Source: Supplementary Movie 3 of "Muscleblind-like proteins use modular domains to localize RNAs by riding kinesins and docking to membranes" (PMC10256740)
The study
The authors ask how MBNL proteins position RNAs in cells. In one approach, MS2 coat protein fused to HaloTag (MCP-Halo), alone or joined to parts of MBNL1, binds a reporter RNA carrying 45 MS2 hairpins, so that RNA-protein particles (RNPs) can be filmed and tracked.

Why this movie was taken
It is an example of the particle-tracking output from the Fiji plugin TrackMate. It is a small cropped region of a living C2C12 mouse myoblast stably expressing MCP-Halo, labelled with the far-red HaloTag ligand JF646. The description says only "MCP-Halo RNP"; whether an MBNL1 part is attached is not stated. Contrast appears inverted: darker pixels are stronger Halo signal. The magenta line is the track overlay. Single panel, no clock. The methods give acquisition at 10 frames per second for 60 s; this file has 425 frames, played at 60 per second, so its exact real-time span is unsure. Scale bar 1 µm.

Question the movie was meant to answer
How does an individual labelled particle move over time, and what path does the tracking software assign to it?

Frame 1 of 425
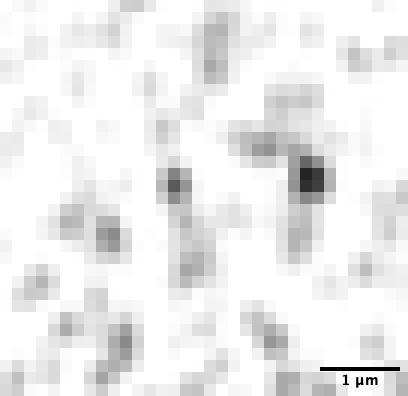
Inside this myoblast, reporter RNA carries 45 MS2 hairpins, and MS2 coat protein binds them as dimers. A fully occupied RNA would therefore gather dozens of MCP-Halo molecules into one point, well above the unbound MCP-Halo around it. In other cells, such RNPs mostly diffuse through crowded cytoplasm. Some are carried in directed runs by kinesin or dynein along microtubules, and others are held still by the cytoskeleton or membranes. MBNL proteins are thought to influence these choices, and following one particle's path helps tell them apart: random wandering, straight runs or confinement. Whether this coat protein carries an MBNL1 part is not stated.

At the start, one compact particle stands out as the strongest Halo signal, probably an RNP with many coat proteins bound. A second, weaker punctum lies about 1.7 µm away, among fainter patches that could be RNPs with fewer coat proteins or out of focus, free MCP-Halo, or noise. The main particle spans only two to three camera pixels, roughly 0.3–0.4 µm, so blur rather than true RNP size probably sets its width. Faint signal extends from it on two sides, but one frame cannot show whether this is neighbouring material or motion. No track is drawn yet, so its mobility is still unknown.

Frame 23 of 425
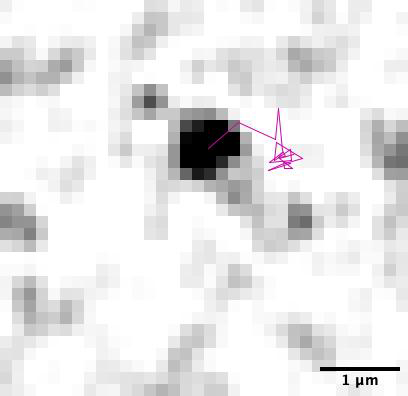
The RNP switches from being held in place to moving freely. Through about frame 19 it jitters within a patch roughly 0.4 µm across without net progress, as expected if the RNA is tethered to cytoskeleton or membrane or caged by crowded cytoplasm; some of this jitter is localisation error. By frame 23 the track has jumped about 0.6 µm to one side, partly returned, then taken two steps of about 0.5 µm, leaving the particle nearly 1 µm from its old site.

If frames are 0.1 s apart, those steps equal about 5 µm/s, faster than typical kinesin or dynein transport. With the reversal and turns, they suggest release and diffusion rather than a motor run. The particle is now broader and stronger, probably from moving into focus, though a second RNP joining it, or the software linking to a different particle, is possible. The weaker punctum from frame 1 did not persist there, so it may have been noise or a briefly in-focus particle.

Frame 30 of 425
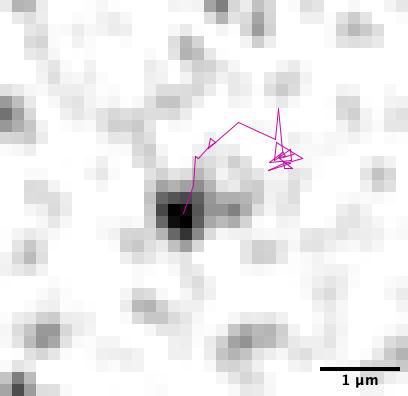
The RNP pauses, then moves again, so its release at frame 23 did not lead to steady free wandering. Through frame 28 it drifts only about 0.2 µm in small steps that partly double back, probably because it is briefly held or caged at a second site. It then makes two successive steps of almost 0.4 µm in nearly the same direction, ending about 1.4 µm from its original patch.

At 0.1 s per frame those steps are nearly 4 µm/s, still fast for kinesin or dynein. Yet the whole interval averages only about 1.3 µm/s, within motor range, and the recent path curves without a large reversal. A motor run with pauses is therefore more plausible than I suggested earlier, but two aligned steps can also arise by diffusion.

The particle's signal dips at frame 24, recovers, and is smaller and weaker again by frame 30. This favours movement through focus over a lasting merger with another RNP at frame 23.

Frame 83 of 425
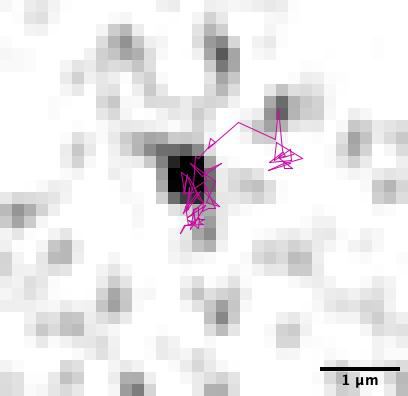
The RNP is held again, in a second region about 1.3 µm from its original patch, and the hold loosens with time. From about frame 30 to frame 57 it rattles within roughly 0.4 µm. By frame 65 it has shifted back toward the way it came, and through frame 83 it moves back and forth over a longer zone. The whole region is about 0.9 by 0.5 µm, and the RNP ends only about 0.5 µm from where it was at frame 30.

At 0.1 s per frame, that is a net speed near 0.1 µm/s, with many reversals. This weakens the motor run I raised at frame 30: a diffusive hop between two confining sites now fits better. The hold could be a flexible tether or a pocket between filaments and membranes. The elongated zone might reflect a neighbouring fibre, but none is labelled.

The particle's signal smears and almost disappears at frames 41–42 and is strong again at 43; it also spreads at 57 and is elongated at 74. Recovery within about 0.1 s suggests movement in depth or during exposure rather than loss of coat protein.

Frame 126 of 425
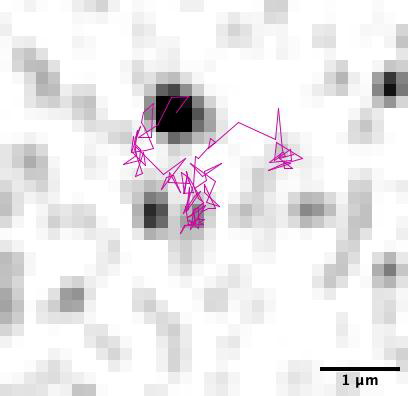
The RNP leaves its second region, is held in a third, then loosens again. It edges sideways until about frame 90, and by frame 97 it has crossed into new cytoplasm, with steps of up to roughly 0.5 µm. Through frame 112 it rattles within about 0.3 by 0.6 µm. Its range widens by frame 119, and by frame 126 it has moved out with steps of 0.2–0.4 µm, the last one doubling back.

Repeated holding and release fits diffusion between pockets of crowded cytoplasm, or brief attachments that break, better than one lasting tether. At 0.1 s per frame, net travel since frame 83 is about 0.9 µm in 4.3 s, near 0.2 µm/s. With so many turns, sustained motor transport remains unlikely, though a short run cannot be excluded.

MCP-Halo signal weakens at frame 105 and recovers by 112, again suggesting movement through focus rather than RNP disassembly.

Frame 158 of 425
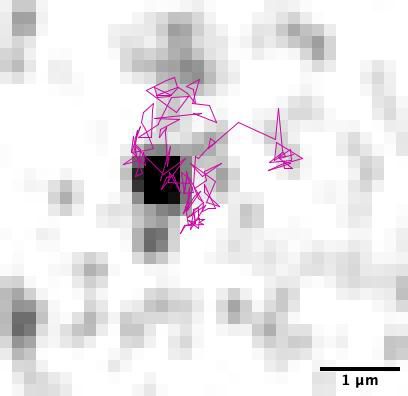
The RNP wanders through a fourth area, then doubles back into cytoplasm it has already visited. Until about frame 147 it roams a zone roughly 0.9 by 0.5 µm, looser than its earlier confinements. A step of about 0.6 µm then carries it back across this zone, and by frame 158 it has reached the crossing it used between its second and third regions.

At 0.1 s per frame, net travel is about 0.8 µm in 3.2 s, near 0.25 µm/s, though that single step equals about 6 µm/s. Looping back by another route fits diffusion through connected spaces in crowded cytoplasm and further weakens sustained motor transport. Entering the fourth area was therefore no lasting escape.

A second strong punctum lies about 0.7 µm away at frame 137 but is no longer distinct by 142. It could be another RNP passing through focus, so a tracking swap is possible. MCP-Halo signal dips at 147 and recovers by 153, as in earlier focus changes.

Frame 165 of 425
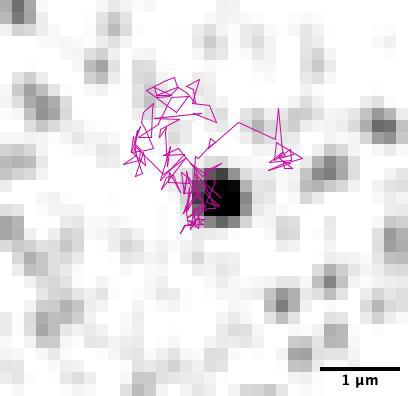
The RNP returns to its second region, which it had left about 70 frames earlier, but this time it is not held there. It first lingers near the crossing, stepping about 0.5 µm away and then partly back through frame 161. By frame 163 it is inside the old region, doubles back slightly at 164, and by 165 reaches the edge facing its original patch.

Net travel is about 0.8 µm in 0.7 s if frames are 0.1 s apart. Individual steps of roughly 0.15–0.5 µm with turns would correspond to a diffusion coefficient near 0.3 µm²/s, within the range reported for mRNPs diffusing in other cells' cytoplasm. This fits diffusion better than a motor run. Re-entry without renewed trapping suggests a space linked to its neighbours, where holding is occasional, though seven frames is too short to exclude rebinding.

The MCP-Halo signal stays strong but elongates at frame 159, probably from movement during the exposure, and is compact again at 165, giving no sign of RNP splitting.

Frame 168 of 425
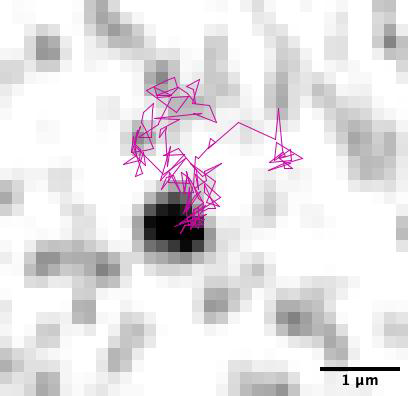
The RNP moves straight back across its second region, ending at the side away from its original patch, so this return has not become renewed trapping. It steps about 0.6 µm across the region at frame 166, returns roughly 0.35 µm at 167, then moves out again by about 0.45 µm at 168. If frames are 0.1 s apart, net travel is about 0.7 µm in 0.3 s. Two reversals within three steps favour diffusion over a motor run, and steps this size resemble those of the preceding interval, though three are too few to show a change in mobility.

The MCP-Halo signal stretches to about 0.9 µm at frame 167, across the line of the steps, then is rounded but broad at 168. Wandering in several directions during an exposure probably explains this, perhaps with some defocus. A second RNP overlapping this one is also possible, but no two separate particles emerge to show joining or splitting.

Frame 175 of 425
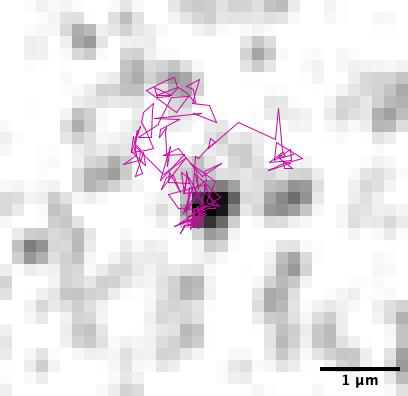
The RNP stays in its second region instead of passing through, so this visit now looks more like loose confinement, and my frame 168 reading of no renewed trapping was premature. It steps about 0.45 µm back into the region at frame 169, then about 0.5 µm toward the crossing by 171. By 173 it has returned by a similar distance, and it shifts about 0.5 µm to the side facing its original patch by 175.

These turns stay within roughly 0.5–0.6 µm, yet most steps are a sizeable fraction of that span. At 0.1 s per frame, this suggests diffusion inside a pocket or on a slack tether rather than rigid anchoring or motor transport. Seven frames cannot separate confinement from chance lingering.

MCP-Halo signal dips at 171, recovers by 173 and is smaller at 175, fitting focus changes. A faint punctum about 0.85 µm away at 171 is not evident at 173, so it gives little support for RNP splitting.

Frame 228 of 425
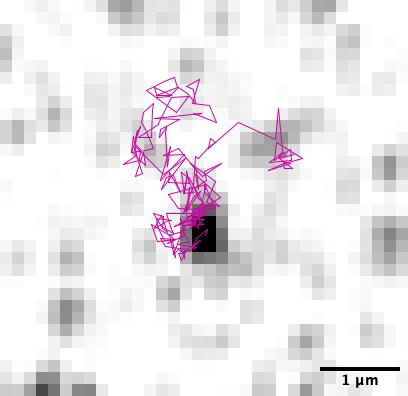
The RNP leaves its second region again, is held briefly in a fifth area just beyond it, farther from its original patch, then loosens and drifts back. By frame 184 it has crossed about 0.7 µm, so the confinement at frame 175 was short-lived. Through about frame 201 it rattles within roughly 0.3 by 0.4 µm. By 210 it has shifted about 0.5 µm along the new area, lingers there through 219, and by 228 is back beside the site of its frame 30–57 hold.

At 0.1 s per frame, net travel is about 0.5 µm in 5.3 s, near 0.1 µm/s. Adjoining areas, each visited for seconds, fit diffusion between linked cytoplasmic pockets or repeated weak binding better than one fixed tether or sustained motor transport.

MCP-Halo signal fades briefly at frames 183, 190 and 195 and recovers within a few frames, as an intact RNP moving through focus would. A second punctum, probably another RNP, comes in and out of focus beside the tracked RNP's original patch from about frame 200. It stays mostly about 2 µm away, too far to confuse the track.

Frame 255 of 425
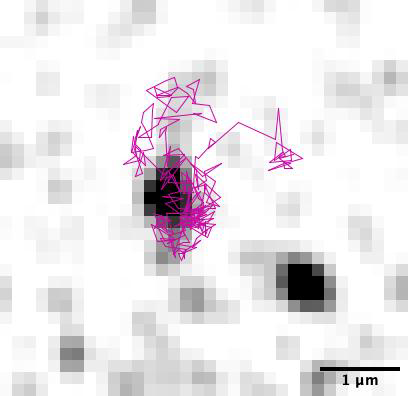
The tracked RNP is retained in its second region again, strengthening the loose confinement suggested at frame 175. Around the site of its frame 30–57 hold, it shifts back and forth by about 0.2–0.4 µm through frame 251. By 255 it has moved toward the crossing to its third region, for net travel of about 0.6 µm. Repeated retention fits a recurrent pocket or weak binding site better than chance lingering. Its MCP-Halo signal broadens at 246 and 251, then becomes strong and elongated at 255, probably through motion and focus.

A second punctum, probably the RNP that had been going in and out of focus beside the tracked particle's original patch, crosses that patch around frames 233–237, strengthens and then leaves it. If it is one particle, it passes about 0.9 µm from the tracked RNP and travels roughly 1.6 µm between 237 and 255. At 0.1 s per frame, that is near 0.9 µm/s, within motor range, but its sideways shifts and similar diffusive mobility leave free diffusion possible. The neighbouring RNPs therefore differ in retention, and the cytoplasm between them is not uniformly immobilising.

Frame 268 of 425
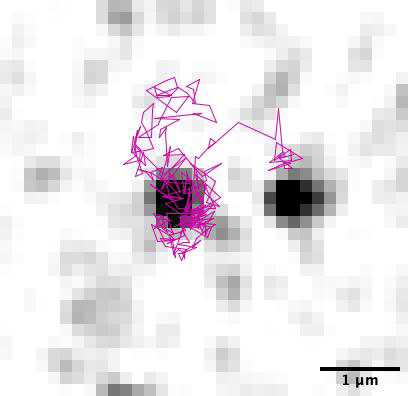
The tracked RNP makes a short excursion out of its second region and is back within about 1.3 s, assuming 0.1 s per frame. It moves roughly 0.4 µm through the crossing by frame 259 and lingers at the edge of its third region through 264. By 266 it has returned, leaving net travel of only about 0.1 µm. This leaky retention fits a pocket with an opening, or weak binding that breaks and reforms, better than a firm anchor.

The neighbouring RNP shifts about within 0.4 µm until frame 261, then heads back the way it came, covering about 0.7 µm by 266 before turning sideways. It ends about 0.5 µm from the tracked RNP's original patch. That reversal weakens the motor run I raised at 255, though switching between opposing motors could also produce it. Its MCP-Halo signal fades at 264 and recovers by 266, probably through focus, so a swap with another particle is possible. The two RNPs stay about 1.5 µm or more apart, with no sign of joining.

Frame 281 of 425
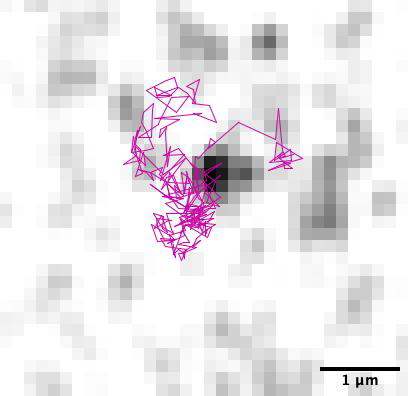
The tracked RNP stays in its second region for another second or so, then makes a quick move to its edge. Through frame 279 it drifts back and forth in shifts of about 0.1–0.4 µm. By 281 it has moved roughly 0.6 µm to the side facing its original patch. At 0.1 s per frame, a shift that size in 0.2 s is ordinary for free diffusion at the mobility estimated at frame 165, so it needs no motor. Its MCP-Halo signal is weaker and stretched along that direction, fitting motion during exposure, though an unresolved second particle is possible.

The neighbouring RNP also fails to get away: it moves about 0.4–0.6 µm between sampled times, yet stays within roughly 0.7 µm. This softens my frame 255 contrast in retention, since both now linger while mobile, and further weakens motor transport. By 281 its signal is a faint streak, probably defocus plus motion, so dissociation need not be invoked. The pair remain over 1.2 µm apart.

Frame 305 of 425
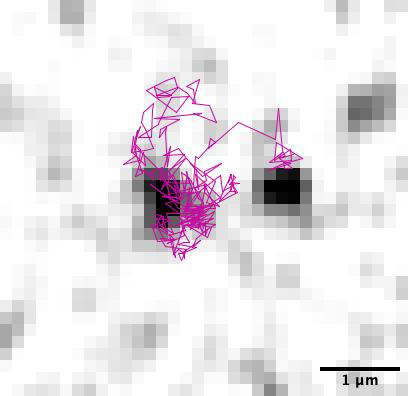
The tracked RNP is caught at the edge it reached at frame 281, then escapes back across its second region at the second attempt. From about frame 285 to 297 it jitters within roughly 0.2 µm, its tightest hold in some time and perhaps mostly localisation error. At 300–301 it appears about 0.5 µm inward, is back at the hold at 302, and then crosses to the far side by 305, about 0.9 µm from the hold. At 0.1 s per frame, a hold lasting over a second, a brief return and a quick exit fit reversible binding or a leaky cage better than one fixed tether, and the exit needs no motor.

The neighbouring RNP's MCP-Halo signal is strong again by 289, supporting my defocus reading at 281. While the tracked RNP is held about 1 µm away, it keeps shifting, then moves about 0.6 µm toward the tracked RNP's original patch between 301 and 305. Holding is therefore local to each RNP, not a general stiffening of cytoplasm. The tracked signal weakens and stretches at 301 but is strong by 305, fitting motion and focus.

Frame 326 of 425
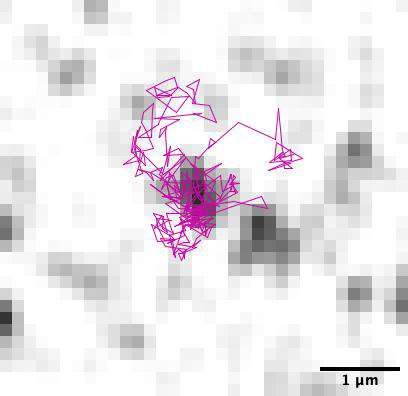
The tracked RNP meets its neighbour without lasting union, and the software briefly follows the wrong particle. The tracked RNP moves about 0.5 µm back into its second region by frame 312 and shifts there through 319, the same leaky retention as before. Meanwhile, the neighbouring RNP visits the tracked RNP's original patch around 309–312, then comes back out and approaches to about 0.9 µm by 319. That patch is therefore not a lasting trap for every RNP.

From 321 to 323 their MCP-Halo signals are bridged into a streak about 1 µm long, but two peaks remain, about 0.5 µm apart at the closest. The track's spike of roughly 0.6 µm is drawn in these frames: its end lies on the neighbour at 321 and 322 and is back on the tracked RNP at 323. The spike is therefore most simply a two-frame linking error, not a movement. The puncta are 0.8 µm apart at 324 and about 1 µm at 326. Chance proximity of diffusing RNPs explains this best, though transient contact is possible and their identities could still be swapped. Both are weaker at 326, probably through focus and motion rather than lost coat protein.

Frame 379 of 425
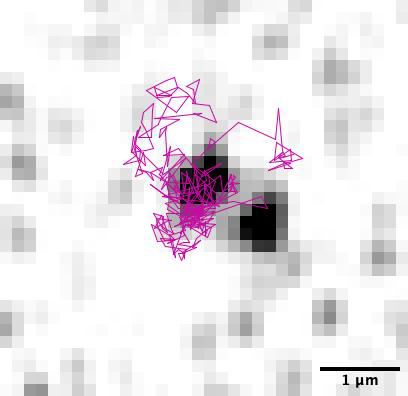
The software stops following the RNP in this interval, although a punctum that is probably the same RNP stays in the second region. The track gains its last lines by about frame 337. The RNP is faint at 335 and 338 and hard to place at 340–341, then strong again by 342, so it probably drifted out of focus and dropped below detection. From there its identity rests on position alone. It lies toward the fifth area at 344, then shifts by about 0.1–0.5 µm between sampled times, ending about 0.2 µm from where it was at 326.

The frame 165 mobility came from a brief, fast stretch. At 0.1 s per frame, the track over lags of 0.3–1.5 s gives nearer 0.05 µm²/s, which would typically carry an RNP about 1 µm in 5.3 s. Here the punctum scatters only about 0.25 µm around its mean, against roughly 0.4 µm expected for such free diffusion. A pocket or weak, reversible binding therefore still fits better than chance lingering, but not decisively.

The neighbouring RNP reaches about 1.7 µm away by 344 and is about 0.9 µm away at 379; it is hard to identify through 361–371, so its continuity is unsure. The two do not move together, arguing against a stable link after their encounter. Both MCP-Halo signals are strong at 379, so bleaching does not explain the earlier dips.

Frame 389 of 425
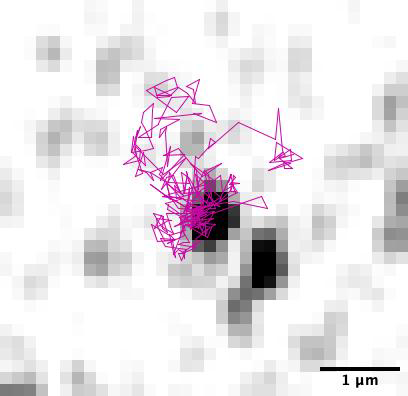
No track line is being added, but the punctum taken to be the formerly tracked RNP remains in the second region, and its neighbour lingers close by without joining it. The RNP first shifts toward the third region at frame 381, then drifts across to the most heavily used part of the old path, for net travel of about 0.5 µm. At 0.1 s per frame, free diffusion at the path's longer-lag mobility of about 0.05 µm²/s would typically carry it about 0.45 µm in that second. Its movement here therefore neither supports nor weakens leaky retention.

The neighbour ends about 0.5 µm away in a similar direction. This could reflect shared local flow or drift, but their separate shifts in between favour chance. Their separation ranges from about 1.1 µm at 382 to 0.65 µm at 387, when their MCP-Halo signals are bridged, then widens to 0.85 µm. That is a close pass, with no evidence of stable binding.

The neighbour's signal splits into a faint streak at 381 and recovers by 382, and it gains a tail at 389, probably from motion and focus. A weaker third RNP could also explain the tail.

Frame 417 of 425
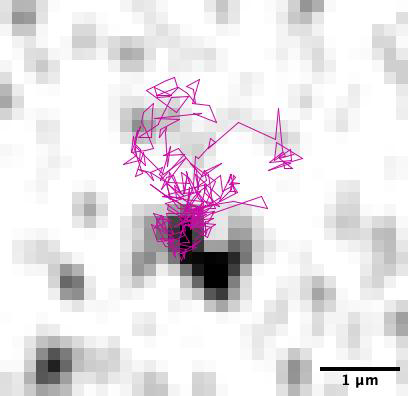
The RNP that was tracked stays in or just beside its second region, still without a track line, and its neighbour remains next to it. The RNP shifts back and forth, lying just outside the old path on the neighbour's side at frames 397–400, then drifts toward the fifth area after about 408, for net travel of about 0.45 µm. At 0.1 s per frame, free diffusion at about 0.05 µm²/s would typically carry it about 0.75 µm. Its scatter, near 0.2 µm against 0.3 µm expected, leans toward retention. The neighbour also stays within roughly 0.7 µm, although it ranged farther earlier, so both may occupy one restrictive patch of cytoplasm.

Their separation falls to about 0.6 µm at frame 398, widens to 1 µm at 403 as they move apart, then closes to 0.6 µm by 417, when their MCP-Halo signals are bridged. Such changes argue against a rigid link, though a loose tether or transient contact remains possible; their closeness makes it easy to confuse one RNP with the other by eye.

The neighbour dims at 394–398 and recovers, while the other RNP is weaker at 403 and almost absent at 407, which suggests independent movement in depth. A third punctum, probably another RNP entering from more than 2 µm away, is too distant to be confused with either.

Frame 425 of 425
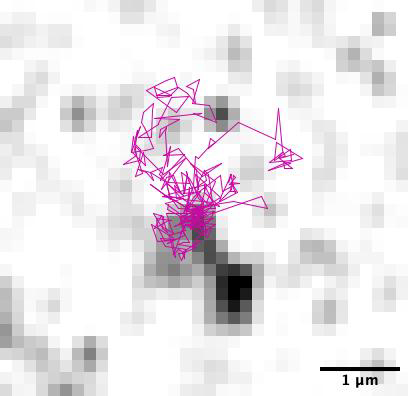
The formerly tracked RNP is still beside its second and fifth regions at the end, while its neighbour edges away and partly returns, so the bridge at frame 417 was no lasting union. By 421 the neighbour has moved about 0.5 µm outward. The pair are roughly 0.9 µm apart at 422 and 425, though a slack link is not excluded. The RNP's MCP-Halo signal is diffuse at 421, compact at 422–424 and a weak streak at 425; the quick recovery argues for motion and focus, not disassembly.

The drawn path has not grown since about frame 337 and spans only about 2.3 by 2.3 µm. At 0.1 s per frame, free diffusion at the path's longer-lag mobility of about 0.05 µm²/s would typically carry an RNP about 2.6 µm in those 34 s, so slow wandering could by itself produce much of this path. The case for leaky pockets or weak binding rests on the reversals and the long stay after about frame 228. Neither reading needs sustained motor transport. Close passes leave possible confusion of the two RNPs, and this movie alone cannot show whether MBNL1 contributes to any retention.

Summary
Reporter RNA with 45 hairpins gathers MCP-Halo into an RNP bright enough to follow through myoblast cytoplasm; in the paper's control movie, MCP-Halo forms compact cytoplasmic puncta with the reporter but not without it. Times assume 0.1 s per frame. The tracked RNP jittered within about 0.4 µm for 2 s, then hopped about 1 µm by frame 23 (2.3 s). It was loosely held in a second region (3–8 s), explored a third and fourth, and doubled back by frame 158 (15.8 s). A fifth area held it briefly (18–20 s). By frame 228 (22.8 s) it was back beside its second region. The track ends near frame 337 (34 s), when the RNP dims; a punctum that is probably the same RNP stays there to the end (42.5 s). A second RNP, in and out of focus beside the original patch from about frame 200, came within about 0.5 µm at 321–323 (32 s) and passed close several times later without lasting union. Fast local steps with little net travel fit slow diffusion, probably with leaky pockets or weak, reversible binding. Dips in MCP-Halo signal recovered, so the RNP probably moved through focus rather than disassembling.

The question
The movie answers this partly. The assigned path is clear: a tangled, reversing track only about 2.3 by 2.3 µm, combining local jitter, hops and returns, without sustained directed transport. It covers about 34 s, not the whole movie. Frames 23, 158, 228 and 335 show it best. One part is probably false: the spike at frames 321–322 lies on the neighbour, so the software briefly picked the wrong particle. Mobility was about 0.3 µm²/s in the fast stretch before frame 165, but about 0.05 µm²/s over longer lags. Beta-actin mRNA in mouse fibroblasts fits two states of 0.4 and 0.1 µm²/s (PMC4764586). Free diffusion at 0.05 µm²/s would typically carry a particle about 2.6 µm in 34 s, so the overall size of the path does not by itself prove confinement. The mechanism, exact speeds and any MBNL1 contribution stay unresolved. Long tracks also favour particles that remain in view, so one example cannot represent all RNPs.

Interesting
First, the tracked RNP repeatedly left and re-entered its second region, and after about frame 228 strayed little: its positions to 337 scatter about 0.4 µm around their mean, against nearly 0.6 µm expected from free diffusion. The region could be a pocket between organelles, or a weak binding site. I am fairly confident of the returns, less so that they exceed chance, and not of the cause. Imaging with ER, microtubule and actin labels, then depolymerising each filament, would test this.

Second, the RNPs came within about 0.5–0.6 µm and their signals bridged at 321–323, yet they separated without moving together. They may lack strong mutual attraction. Confidence is moderate, because depth is unseen and identities may swap. Two-colour RNAs tracked in three dimensions would show true contacts, and comparing MCP-Halo with MBNL1 fusions would test adhesion.

Third, the neighbour entered and left the tracked RNP's original patch, and kept moving while the tracked RNP was held (285–297). Holding may therefore depend on each RNP's state, such as translation or bound proteins; in fibroblasts, releasing ribosomes with puromycin made beta-actin mRNA faster and less corralled (PMC4764586). Confidence is low, with only two particles. Puromycin treatment with a nascent-peptide label, across many tracks, would test this.

